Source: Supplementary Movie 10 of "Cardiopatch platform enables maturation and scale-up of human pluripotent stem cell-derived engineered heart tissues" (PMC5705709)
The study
The authors build sheets of heart muscle ("cardiopatches") from human iPSC-derived cardiomyocytes in hydrogel, test their electrical and mechanical function, and implant them in mice and rats.

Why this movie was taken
A 7 × 7 mm patch was sutured onto the heart surface of a nude rat. Three weeks later the heart was removed, Langendorff-perfused, given blebbistatin to stop motion, and filmed by two cameras at once. Red is membrane voltage in the rat heart (di-4-ANEPPS dye); green is calcium in the patch (GCaMP6, carried only by the human cardiomyocytes). Traces at the bottom show both signals from a single recording channel; the yellow line marks the current time. External pacing from the top was applied for the 1st and 3rd red pulses. Recording was at 500 Hz, 150 µm resolution; the printed clock starts at 0.000 s and appears to end at 1.960 s (about 10 ms per frame; the last digits are hard to read). No scale bar.

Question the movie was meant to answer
How does electrical activity in the host heart relate in time and space to activity in the implanted patch?

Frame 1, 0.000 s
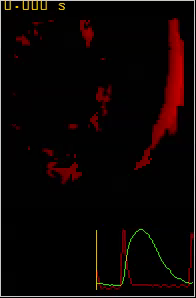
The system is two heart muscles in contact: a perfused rat heart and, sutured to its epicardium, a three-week-old graft of human cardiomyocytes. In the host, sodium current drives each upstroke, gap junctions pass it from cell to cell, and potassium currents end the short rat action potential; di-4-ANEPPS follows this voltage. In the human cells, depolarization admits calcium and triggers its release from the sarcoplasmic reticulum, so GCaMP6 reports their activation, but more slowly. Blebbistatin blocks myosin and leaves excitation intact. The experiment asks whether host and patch fire together or independently. They could be coupled, but in other work, scar between an epicardial graft and the host often blocks conduction.

The host is probably finishing repolarization after an earlier beat. Its voltage trace starts partly raised and drops at once to baseline, while voltage signal persists in a band along one side of the heart and in scattered islands. That band may repolarize late, though thresholding and noise could explain the islands. The patch is at rest, with no calcium signal in the image and a trace near its floor. The plotted traces already show a host spike followed closely by a slower calcium transient; one such pairing cannot by itself prove coupling.

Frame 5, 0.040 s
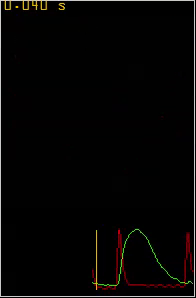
The host finishes repolarizing and reaches electrical rest, as potassium currents return the last depolarized cells to their resting voltage. The scattered islands lose their voltage signal almost entirely within 10 ms and do not flicker back, which favours late-repolarizing tissue over random noise. The lateral band lasts about 30 ms longer, retreating from both ends and from its inner edge toward a strip midway along the heart's margin, and is gone by 0.040 s. Those cells were probably activated last or have longer action potentials; weaker dye signal at the curved edge could also affect the apparent order.

The patch stays silent, its calcium trace near the floor. That is informative: its plotted transient lasts roughly half a second, far longer than a host action potential. Had the human cells fired with the host beat now ending, calcium should still be high. The patch therefore probably did not respond to that beat, which argues against reliable one-to-one coupling.

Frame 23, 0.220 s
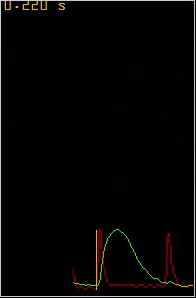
Host and patch both sit in electrical diastole for about 180 ms. Inward-rectifier potassium current probably holds the rat myocytes near rest, letting their sodium channels recover. No voltage signal reappears in the heart, and no calcium signal appears in the patch. Human iPSC-derived cardiomyocytes often beat spontaneously, but these stay quiet here, their calcium trace drifting along its floor.

At 0.220 s that rest is ending. The clock line meets the foot of the host's next upstroke, although no wavefront yet stands out on the heart, perhaps because of display thresholding. This is probably the first paced beat. The plotted patch calcium begins rising within roughly 10–20 ms of it, which would fit conduction from the host, direct capture by the stimulus, or coincidence.

The trace now extends past a second host spike, peaking near 0.89 s, followed by only a tiny calcium bump, possibly optical crosstalk. This strengthens the earlier case against one-to-one coupling, although residual refractoriness could also block a response.

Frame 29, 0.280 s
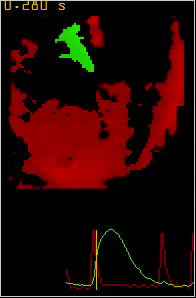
The stimulus excites the rat ventricle, and sodium current and gap junctions carry the wave away from the paced end. Voltage signal occupies only that end at 0.230 s, leaves just a small gap near the opposite end at 0.240 s, and fills the visible heart at 0.250 s. Repolarization follows that order only in part. By 0.280 s the paced region has mostly recovered while the far region stays depolarized, but a band just inside the lateral margin has recovered too, although the wave reached it late. Its action potentials may be shorter, or residual motion may distort its signal. The lateral margin itself again recovers late.

The human cells now activate. Patch calcium first crosses display threshold as a speck at 0.270 s, then as an elongated area at 0.280 s, near the paced end. The speck lies beside a dark streak that is probably the pacing electrode's shadow, about 1 mm or less from the patch. The trace began rising during the host upstroke, so the lag largely reflects slow calcium kinetics and thresholding.

A third host spike has entered the plot, and patch calcium seems to turn upward with it. Responses to paced beats 1 and 3 but not unpaced beat 2 favour direct capture by the stimulus over conduction from the host.

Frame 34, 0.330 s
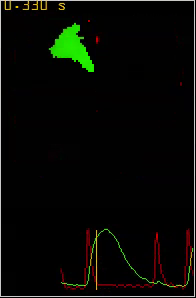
The rat ventricle completes repolarization while the human cells are still loading their cytosol with calcium. The main ventricular wall loses its voltage signal by 0.300 s, the end farthest from pacing last. Paced and far ends each stay depolarized for roughly 50 ms, so recovery there mostly follows activation order. The lateral margin lasts until about 0.320 s, shrinking to the same strip as on the previous beat. Because it had depolarized with the rest by 0.250 s, longer action potentials now explain it better than late activation, although optical effects at the curved edge remain possible.

Patch calcium spreads to its full visible area by 0.290 s and then holds that outline. Its trace keeps climbing toward a plotted peak near 0.41 s, probably combining calcium release, entry and GCaMP6 lag. Calcium outlasting host voltage therefore does not itself indicate uncoupling.

The plotted calcium now clearly rises with paced beat 3, confirming that response. Calcium was nearly back to baseline before unpaced beat 2, making refractoriness a weaker explanation for that missed beat.

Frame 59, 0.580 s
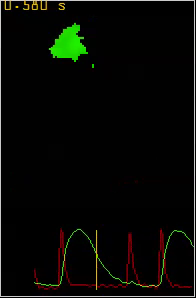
The human cells pass from loading calcium to clearing it. SERCA probably returns calcium to the sarcoplasmic reticulum while sodium-calcium exchange exports the rest, and slow GCaMP6 unbinding adds to the delay. The patch trace peaks near 0.41 s, as plotted earlier, and has fallen to a little over half its height by 0.580 s. Recovery is uneven: the narrow arm of the patch dims by 0.540 s and is reduced to a speck by 0.580 s, while the broader region stays above threshold. The arm may clear calcium faster, or hold fewer labelled cells and a weaker signal.

The rat ventricle remains in diastole throughout, its voltage trace flat. Brief voltage streaks near the end far from pacing come and go without spreading, so they are more likely noise or edge artefact than beats. Patch calcium falling slowly over a silent host shows no sign of driving it.

The plotted response to paced beat 3 now peaks at nearly the same height as the first, so the patch recovers fully between paced responses.

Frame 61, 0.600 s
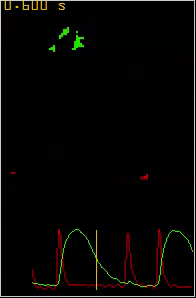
The human cells are clearing calcium nearly in step, and most of the patch passes the halfway point of its decay within about 20 ms. At 0.590 s the signal is lost along the side facing away from the paced end and in a gap in the interior; by 0.600 s only three peripheral remnants are left. This is not a sudden emptying, because the patch trace falls only slightly, to about 45–50% of its peak. The tissue is probably crossing a display threshold near that level, since the trace stood at a similar height when the patch appeared at about 0.28 s. Calcium therefore stays above half-maximum for roughly 0.3 s. Such uniform decay fits human cells that were activated almost together, probably through gap junctions within the graft or by simultaneous stimulus capture. The remnants may clear more slowly, or reflect noisier signal at the patch edge.

The rat ventricle stays in diastole: two isolated voltage specks near its far end do not spread, and its trace is flat, so they are probably noise.

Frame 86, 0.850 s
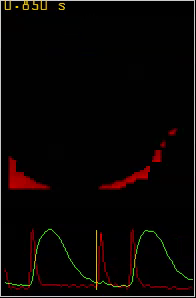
The human cells finish clearing calcium while the rat ventricle stays in diastole, so the patch approaches host beat 2 nearly reset. The last patch remnants drop below threshold by 0.620 s, and the calcium trace then falls ever more slowly to about 7% of its peak by 0.850 s, as expected when SERCA and sodium-calcium exchange have less calcium left to move. Most of the graft has probably repolarized by now, which further weakens refractoriness as the reason for its missed response, though calcium does not measure voltage recovery directly.

Voltage signal builds along the far margin of the heart, but I doubt it is a beat: it lasts over 200 ms without invading the ventricle, waxes and wanes at one corner, and leaves the trace flat. Its persistence makes baseline drift at the heart's edge likelier than the random noise I suggested earlier. At 0.850 s the host stands just before its unpaced upstroke.

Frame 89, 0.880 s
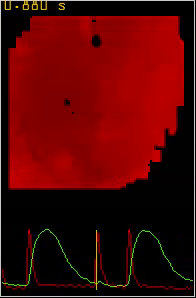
The rat heart now fires its own unpaced beat, and the wave takes a different route from paced beat 1. At 0.870 s the ventricle is still mostly at rest, with new voltage signal along its lateral margin and specks near the pacing end. By 0.880 s nearly the whole visible surface is depolarized. Paced beat 1 instead swept from the pacing end over about 20 ms. Near-synchronous activation fits an intrinsic beat delivered to many sites by the His-Purkinje system, though an ectopic focus elsewhere is possible. Signal is strongest toward the lateral margin, so that side may lead, but edge thresholding could mimic this. Two small gaps may be late or poorly recorded tissue.

The patch shows no calcium signal yet, which proves little because its paced signal appeared about 40 ms after the host's first voltage signal. Its plotted trace, however, gives only a tiny bump, so the host wave apparently surrounds the graft without exciting it.

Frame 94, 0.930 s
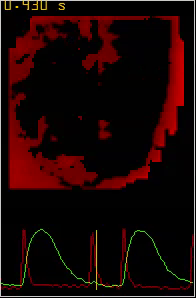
The rat ventricle peaks and repolarizes, while the human cells stay silent. Voltage is maximal at 0.890–0.900 s, then falls first in a band just inside the lateral margin, which opens up at 0.920 s; most of the central wall follows within 10 ms. Stronger early signal on that side suggests the wave arrived there first, but the order of recovery is not clean evidence for this, because the same band also recovered early on paced beat 1, when it was activated late. Locally shorter action potentials, or residual motion near the edge, probably contribute. The pacing end recovered among the first on beat 1 but still holds patches of signal now, so activation order matters as well. The lateral margin is late once more, but signal also lingers around other edges, making an edge effect harder to dismiss.

No patch calcium appears about 60 ms after this beat's first voltage signal, beyond the roughly 40 ms lag on beat 1. The image now supports the missed response, and the tiny trace bump is already subsiding.

A fourth host spike enters the plot, about 0.64 s after beat 3. Beat 2 followed beat 1 similarly, suggesting an intrinsic pacemaker reset by each paced beat.

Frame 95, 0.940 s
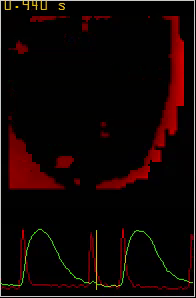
The rat ventricle finishes repolarizing from its own beat, potassium currents returning the last parts of the main wall to rest within about 10 ms. The pacing end and the side opposite the lateral margin held voltage signal at 0.930 s, but by 0.940 s only a few islands remain there. Tissue just inside the lateral margin recovered first and the opposite side late, which fits activation arriving from the lateral side, but also fits the early recovery of that same band on paced beat 1. The recording channel is still on the falling limb of its spike.

The lateral margin barely changes, as on beat 1. Staying late under two different activation routes fits longer action potentials there, but an edge effect remains possible. The persistent far corner is less convincing as muscle, because it also carried signal in diastole before this beat.

The human cells remain at diastolic calcium, now about 70 ms after the host's first voltage signal, so this host beat still shows no sign of having excited the graft.

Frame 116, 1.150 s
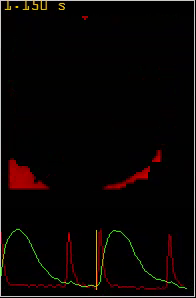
Both muscles return to diastole, and the human cells let beat 2 pass without even a delayed response. Patch calcium sinks to its floor and no signal appears through 1.150 s, about 280 ms after that beat's first voltage signal, so slow conduction into the graft is an unlikely explanation. The plot now runs past unpaced beat 4 and shows barely a pause in the declining calcium tail, a second apparent failure. This strengthens direct stimulus capture over coupling through the host.

The rat ventricle's main wall stays at rest, but the lateral margin holds most of its signal until about 0.98 s, roughly 0.11 s after activation, and a thin line until 1.04 s. On beat 1 it lasted about 0.09 s, and it stayed dark in the long diastole between. Signal tied to each beat fits residual contraction at the curved edge, or locally slow repolarization, better than slow drift. The far margin and corner differ: they fade by about 1.08 s and build again while the trace is flat, as drift would.

At 1.150 s the clock meets the foot of paced beat 3, and a speck at the paced end may be its first depolarized tissue. Beat 3 peaks only about 0.3 s after beat 2, against 0.64 s before each unpaced beat, as expected of an imposed stimulus.

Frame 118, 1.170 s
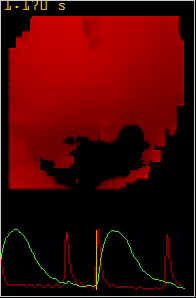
The paced stimulus excites the rat ventricle again, and sodium current and gap junctions carry depolarization away from the pacing end. After the speck at 1.150 s, the wave holds about a fifth of the visible heart at 1.160 s, reaching about a third of the way to the far end on its leading side. By 1.170 s it has taken all but an irregular area near the far end. This repeats the general course of beat 1, unlike the near-synchronous beat 2, and shows that about 0.3 s was enough for the host to recover its excitability. The lopsided front may reflect faster conduction along muscle fibres, or where the electrode touches. Signal flanking the unexcited area at the far edge was already there in diastole, so it is not evidence of a second wavefront.

The human cells show no calcium in the image, as expected this early, but their plotted calcium begins its steep rise here, almost with the host upstroke. That near-coincidence fits simultaneous capture by the stimulus; rapid host-to-patch conduction could look similar, but beats 2 and 4 argue against it.

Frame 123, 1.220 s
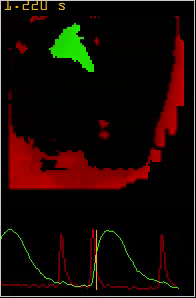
The rat ventricle goes from fully depolarized to mostly repolarized within about 40 ms, just as the human cells reach visible calcium release. The last unexcited area near the far end is depolarized by 1.180 s. Voltage then falls first at the pacing end, which breaks up at 1.210 s, and by 1.220 s signal remains mainly at the far end and lateral margin. The pacing end held patches of signal late in beat 2 but leads recovery here, so the route of excitation matters. It is not the whole explanation: the far wall recovers late on both beats, and the upper part of the band inside the lateral margin recovers early on both. Fixed local differences in action potential duration probably add to activation order.

Patch calcium appears at 1.210 s as strands and fills the graft by 1.220 s, while its trace is near half-maximum, supporting the display threshold inferred earlier. The lag behind the host's advancing wave, about 50 ms, resembles beat 1. The strands outline the patch rather than advancing across it, which suggests nearly simultaneous activation, though 10 ms frames and thresholding could hide fast conduction within the graft. This second matched response again favours stimulus capture without proving it.

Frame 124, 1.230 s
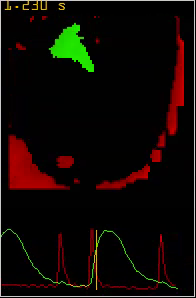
The rat ventricle completes most of its repolarization within 10 ms, while the human cells are still raising their calcium. Voltage signal spanned the far end at 1.220 s. By 1.230 s the central far wall has returned to rest, leaving one island, a thin rim and the far corner, while the recording channel nears baseline. The island lies inside tissue that was still depolarized a frame earlier, and an island also lingered at this site after beat 2, so it is probably a small group of late-recovering myocytes, or a stable recording fault there, rather than new excitation. Recovery still runs broadly from the paced end to the far end, as on beat 1. The corner is weaker evidence, because signal also persisted there in diastole; the lateral margin narrows from its inner side after each beat.

The patch keeps its full outline, and its trace climbs to roughly 65% of a plotted peak still about 0.1 s away. The graft has therefore finished recruiting visible area, but its cells are still accumulating calcium, with GCaMP6 lag probably contributing.

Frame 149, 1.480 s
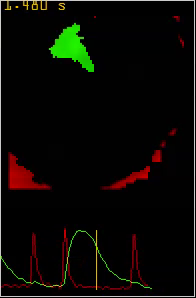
The human cells pass from calcium loading into clearance, while the rat ventricle rests between beats. The patch trace climbs to a broad plateau at about 1.29–1.40 s, where release and entry roughly balance removal, then falls to about 70% of peak by 1.480 s as SERCA and sodium-calcium exchange probably take over. The patch keeps its full outline, but its narrow arm is beginning to dim, at about the same delay after activation as on beat 1. That repeat points to a stable local difference, either faster clearance or fewer labelled cells, rather than chance.

The host's late island is gone by 1.250 s and its trace is flat. Signal persisting at the far corner and far margin grows and shrinks without spreading, again fitting edge drift.

High patch calcium beside a silent host shows no sign of the graft driving it. The plotted record now appears complete: two paced responses, and two unpaced host beats without a comparable transient.

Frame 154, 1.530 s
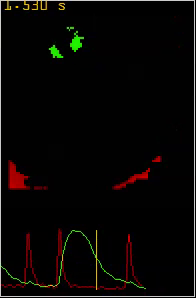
The human cells are clearing calcium on almost the same schedule as after beat 1. SERCA and sodium-calcium exchange probably do most of this, with GCaMP6 unbinding adding lag. The patch trace falls from about 70% to just over half its peak. The narrow arm breaks up by 1.500 s and is gone by 1.510 s. The broader region then opens an interior gap at 1.520 s and is reduced to two main remnants by 1.530 s, about 0.32 s after patch calcium first appeared, against about 0.33 s on beat 1. The sudden loss of area again reflects the display threshold near half-maximum.

The repeated order, arm first and then most of the body, strengthens the case for stable local differences in calcium handling or GCaMP6 signal. One remnant overlaps the formerly strongest part of the patch, so edge noise is a weaker explanation for it.

The rat ventricle stays at rest: its trace is flat, and the edge signal shrinks without spreading.

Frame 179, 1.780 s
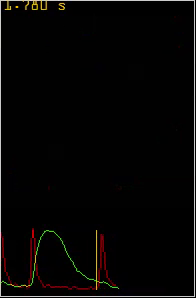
The human cells finish most of their calcium clearance, leaving the patch nearly reset just before the host's next intrinsic beat. The last remnants fall below threshold by 1.550 s. The calcium trace drops from about half its peak to roughly 10% by 1.780 s, steeply until about 1.62 s and then slowly, as SERCA and sodium-calcium exchange probably have less calcium left to remove. At the same delay after beat 1 the tail was similarly low, so unpaced beat 4 will meet the graft in nearly the same state as beat 2 did, again making refractoriness a weak excuse for a missed response.

The rat ventricle remains in diastole, with its trace flat and the upstroke of beat 4 plotted about 30 ms ahead. Edge signal shrinks unevenly and is essentially gone by 1.780 s. Before beat 2 it had built up instead, so it is not a consistent precursor of intrinsic beats, which further favours drift.

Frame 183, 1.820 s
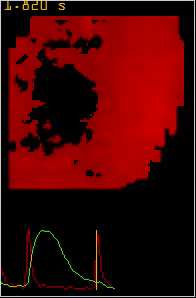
The rat ventricle fires its second intrinsic beat, going from rest to almost entirely depolarized within 10 ms, as beat 2 did and unlike the paced sweeps. At 1.820 s voltage signal covers most of the surface and is strongest toward the lateral margin, so a lateral lead now has better support. A speck at the distal part of that margin at 1.810 s is not evidence for it, because the same spot lit up several times in diastole without a beat. The main unexcited area lies toward the opposite side, where beat 2 also recovered late. Signal encloses it on all sides, so wavefronts probably converge from several Purkinje-fed sites, although weakly recorded tissue crossing threshold late could look similar.

The interval since beat 3 is about 0.65 s, matching that between beats 1 and 2, which fits a pacemaker reset by pacing. The two intrinsic beats are also about 0.94 s apart, close to the 0.93 s between paced beats, so an unreset pacemaker running at nearly the pacing rate is not excluded.

The human cells show no calcium signal. It is too early to judge from the image, but their plotted tail only pauses slightly and keeps falling.

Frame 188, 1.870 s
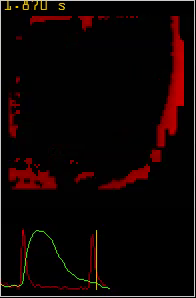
The rat ventricle completes depolarization and then repolarizes, while the human cells again fail to answer. The last unexcited tissue, opposite the lateral margin, fires by 1.830 s. Voltage then falls first just inside the lateral margin, fading at 1.850 s and clearing by 1.860 s; the rest of the main wall follows within 10 ms. Early- and late-activated regions each stay depolarized for roughly 40–50 ms, so recovery partly follows activation, and beat 2 recovered in a similar order, as one repeatable intrinsic route would give. The band inside the margin also recovered early on paced beat 1 despite late activation, so its action potentials may be shorter as well. The lateral rim again outlasts the wall. One spot near the pacing end signals weakly here but was strong on both paced beats, so shading alone does not explain it; it may be where the electrode touches the heart.

No patch calcium appears about 60 ms after first host voltage, beyond the 40–50 ms paced lag, and its plotted trace declines to the record's end after a brief pause. Two paced responses and two unpaced failures favour stimulus capture over host conduction.

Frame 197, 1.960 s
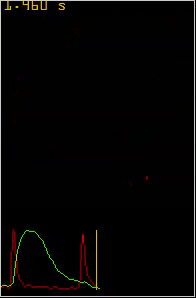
The rat ventricle settles into diastole and the human cells end the record unexcited. Patch calcium eases to its floor, with no signal by 1.960 s, about 150 ms after beat 4's first host voltage, so a modestly delayed response is excluded. The recording channel's voltage tail also reaches baseline.

The lateral margin narrows from its inner side and clears by about 1.94 s. Most of its signal outlasts every beat by a broadly similar time, ending about 0.09–0.13 s after activation, and it is almost absent in the diastoles between. That timing ties it to excitation, so slight residual contraction at the curved edge or locally slow repolarization fits better than drift. The far corner nearly clears, then briefly returns without spreading; it did the same in diastole, and edge drift remains the better reading there.

The movie shows a living, excitable graft that answers both paced beats and neither intrinsic one. Direct stimulus capture of an electrically isolated patch is the simplest reading, perhaps because of scar, which is not visible here. With two beats of each kind, conduction that succeeds only along the paced route remains possible.

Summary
The rat ventricle conducts by sodium current and gap junctions. The grafted human cardiomyocytes release calcium when they depolarize, and GCaMP6 reports this slowly. The host fires four beats. Paced waves sweep from the stimulated end at about 0.23–0.25 s and 1.15–1.18 s. Unpaced beats depolarize most of the surface almost at once, at 0.87–0.88 s and 1.82 s, probably through Purkinje fibres. Main-wall tissue stays above display threshold for only about 40–50 ms.

Patch calcium appears at 0.27 s and 1.21 s, just after each paced beat. It peaks near 0.41 s and 1.29–1.40 s, and fades from the image by 0.62 s and 1.55 s as SERCA and sodium-calcium exchange probably clear it. Neither unpaced beat evokes a transient: the graft is dark at 0.94 s and 1.96 s. An earlier host beat, ending as the movie starts, also seems to have left it silent. Signal at the far edge is probably drift; the lateral margin's late signal follows each beat, so it is residual motion or slow repolarization.

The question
The movie answers partly. The patch is alive and excitable after three weeks, but its activity follows pacing, not every host beat. Host and patch rise together at 0.23–0.28 s and 1.15–1.22 s, plotted calcium starting within about 10–20 ms of the host upstroke; the host fires without the patch at 0.87–0.94 s and 1.81–1.96 s. High patch calcium over a resting host (0.58 s, 1.48 s) shows no sign of the patch driving it. Only about 6 mm² shows calcium, far less than the 49 mm² implanted, perhaps because of thresholding or graft loss.

The simplest reading is an electrically uncoupled graft captured directly by the stimulus: what looks like the electrode's shadow ends about 1 mm or less from it. In other work, none of six detectable epicardial human patches on rat hearts was coupled (PMC4498815). Because responses alternate, 2:1 block would need patch refractoriness beyond 0.65 s. That seems long: a three-week patch in another movie of this study stays depolarized for about 0.33 s in culture, and other human tissues followed 2.5 Hz stimulation (PMC12477673). Conduction only along the paced route remains possible. Patch voltage was not recorded.

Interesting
Intrinsic beats follow paced beats by about 0.64–0.65 s both times. Pacing may reset the host pacemaker. However, paced beats are 0.93 s apart and intrinsic ones 0.94 s, so an unreset pacemaker of nearly equal period would look the same. Confidence is low to moderate. Varying stimulus timing while recording atrial electrograms would test this.

In the main wall, recovery follows activation only in part. The paced end recovers early only when activated early, but the far wall tends to recover late on every beat, and a band inside the lateral margin stays depolarized for about 42 ms against about 50 ms elsewhere, averaged over four beats. Regional action potential differences probably exist, though residual edge motion could mimic that band. Duration maps from unthresholded voltage during pacing at several sites would test it.

The patch's narrow arm loses calcium signal before its body after both responses (0.58 s; 1.50–1.51 s). It could hold faster-clearing cells, or fewer or weaker-labelled ones. The order is repeatable, but the cause is uncertain. Normalized local decay times, then histology of the arm for cell density, GCaMP6 and SERCA, would separate these.

